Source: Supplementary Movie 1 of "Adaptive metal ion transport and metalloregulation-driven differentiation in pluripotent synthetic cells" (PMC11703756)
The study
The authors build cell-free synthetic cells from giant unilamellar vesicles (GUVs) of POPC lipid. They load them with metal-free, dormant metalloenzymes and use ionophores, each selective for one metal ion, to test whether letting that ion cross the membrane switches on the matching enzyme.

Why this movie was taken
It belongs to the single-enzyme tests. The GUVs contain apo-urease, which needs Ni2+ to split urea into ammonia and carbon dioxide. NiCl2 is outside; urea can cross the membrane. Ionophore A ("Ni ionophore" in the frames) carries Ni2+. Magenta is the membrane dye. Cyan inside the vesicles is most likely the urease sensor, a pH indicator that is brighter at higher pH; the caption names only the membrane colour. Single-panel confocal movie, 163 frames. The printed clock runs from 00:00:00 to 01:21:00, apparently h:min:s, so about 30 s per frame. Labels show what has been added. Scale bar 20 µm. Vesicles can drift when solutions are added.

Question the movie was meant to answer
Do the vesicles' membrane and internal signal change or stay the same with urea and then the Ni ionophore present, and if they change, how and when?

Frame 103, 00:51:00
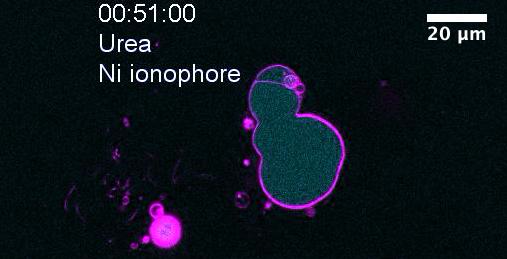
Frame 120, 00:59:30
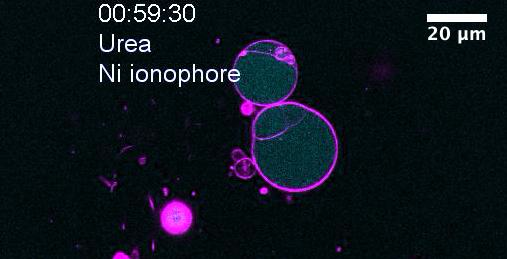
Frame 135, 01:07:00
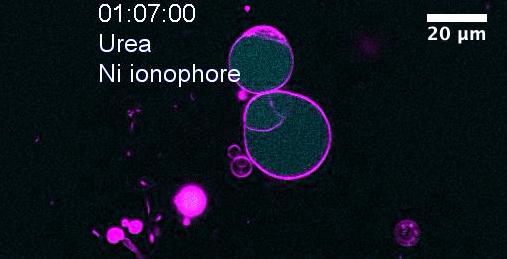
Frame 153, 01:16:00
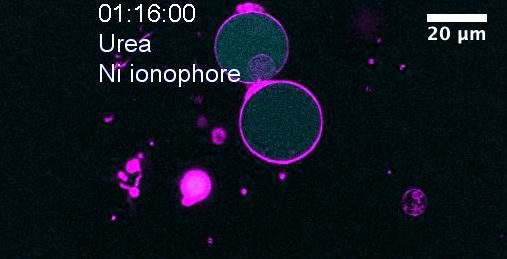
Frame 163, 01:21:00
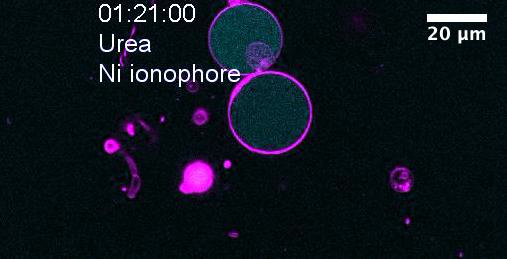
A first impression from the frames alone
The lower lumen dims only while the neck or pocket is present, then becomes steady after release and closure. Seen (my notes): the two lobes were equally bright at 51 min. By 59.5 min the main lower lumen had lost about a quarter of its signal while the upper barely changed, and it lost another 5 to 10% by 67 min. It was slightly dimmer just after the 71 min event and then steady to 81 min. Inference: the timing fits a leak at the neck that was open while the pocket was trapped and sealed when it left. Bleaching or a change in the medium should not stop for one lumen at that moment. Ammonia loss, Ni2+ quenching or a change of optical depth are alternatives, and the stop could be coincidence in one vesicle.

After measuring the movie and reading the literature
Lower vesicle stops fading when neighbour pulls out
In the one double-lobed synthetic cell filmed, the lower chamber's pH dye faded while part of the upper vesicle was stuck inside it and stopped fading about when that part pulled out, while the upper chamber stayed steady; why it faded, by fluid exchange or by pH loss, is not settled.

The tests that would settle the cause cannot be run on these files: there is no inert lumen dye, no outside dye and no depth series, and the event was filmed once, in one vesicle. What follows is a description of that vesicle.

Between 51 and 81 minutes it has two lobes. They start equally bright in the pH sensor; the lower then fades to 0.87 of the upper by 56 min, 0.68 by 69 min and about 0.62 after the trapped pocket pulls out, where it stays. The upper lumen and the membrane brightness hold steady from 56 min, so bleaching and a focus change are unlikely. A change of slope is strongly supported in the lower lumen, and the same test finds none in the upper lumen or within the earlier or later stretch of the lower one.

Three results narrow the claim. Fading began at about 38 min, well before a resolved neck. The fitted break, 72-75 min, is slightly later than the release, and an abrupt step does not fit better than a hinge. With local background subtracted both lumens drift down slightly afterwards.

The images suggest a thin-walled vesicle leaving a thicker-walled shell: the lower membrane is at least about 1.7 times as bright in dye, its bright rim ends at the neck, and the pocket holds fluid like the upper lobe, which it rejoins. I infer that the shell was open to the medium and closed when the pocket left. I cannot say what passed through. Volume estimates first suggested that inflow alone explains the last 11% drop, but over 24 reasonable choices the total sensor after release is 0.88-1.09 of that before, and only 12 lie within 5% of equality. Loss of base without loss of dye also remains possible: the sensor roughly doubles in activated vesicles in the paper's own figures, so a return towards neutral could give the observed contrast.

Movie 3 shows two lobes emptying at different rates, under lipase attack and without stopping; Movie 2 has no sensor. The paper shows this vesicle in Fig. S7c as "incomplete cell division", up to 60 min, without comparing the lobes. Partial loss through pores that reseal is well established. What is left is a single, ordinary-looking case, useful mainly as a reminder that sensor brightness in deforming vesicles may not report enzyme activity alone.

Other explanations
- pH loss without dye loss or dilution: about 25%. Not excluded. The solution curve allows a fall to about 0.67, but inside GUVs the sensor roughly doubles on activation (about 17 to 35, Fig. S6a; about 14 to 35, Fig. S9b), so reversal could give about 0.5. The observed 0.62 lies inside that. Final net of about 28 is below the pre-activation 52, which would need more than pH, but the comparison crosses stage moves. It does not by itself explain the stop.
- Coincidence, the decay reaching its plateau: about 12%. No break is found inside the earlier or later stretch, but n=1.
- Focus or optical depth: about 8%. Ring and upper lumen steady; the apparent radius shifts near frame 135.
- Bleaching: about 2%. Upper lumen flat under the same scan; right-edge vesicle 140.5 to 139.0 over frames 39-80.
- Ni2+ quenching: about 3%. Should affect both lumens; not tested directly.

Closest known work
- PMC4197780 (opened), nearest: osmotically stressed giant vesicles lose part of their solute at each pore opening, then reseal. Same: partial loss ending on resealing. Differs: roughly 1 s pores, directly seen, no trapped vesicle. Left as new: only the association, in one vesicle, of the end of fading with withdrawal of a trapped pocket.
- PMC11267425 (opened): vesicles with a double-bilayer bright segment and a single-bilayer dim one. Same two-brightness look. Differs: formed with triacylglycerol; no contents dimming in the passages read.
- PMC9224789 (opened) and PMC8306738 (opened): urease-driven budding and division in mixed fatty-acid membranes; the review describes FRAP showing separation of daughters. No one-sided loss in the passages read.
- PMC10859933 (not opened, abstract only): osmotic cycles drive solute delivery into vesicles. A lead only.

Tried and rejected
- Dilution with exact conservation: first supported, then found to depend on windows and radii (12 of 24 within 5%); downgraded.
- "pH reversal cannot reach 0.62", from the solution curve alone: withdrawn after Figs. S6a and S9b.
- Abrupt step at 70-71 min as a proven break: step model did not beat the hinge.
- Upper radius from membrane peaks and pocket area by segmentation: unstable, discarded.
- Searches for inner-vesicle expulsion and one-daughter leakage: no direct match.

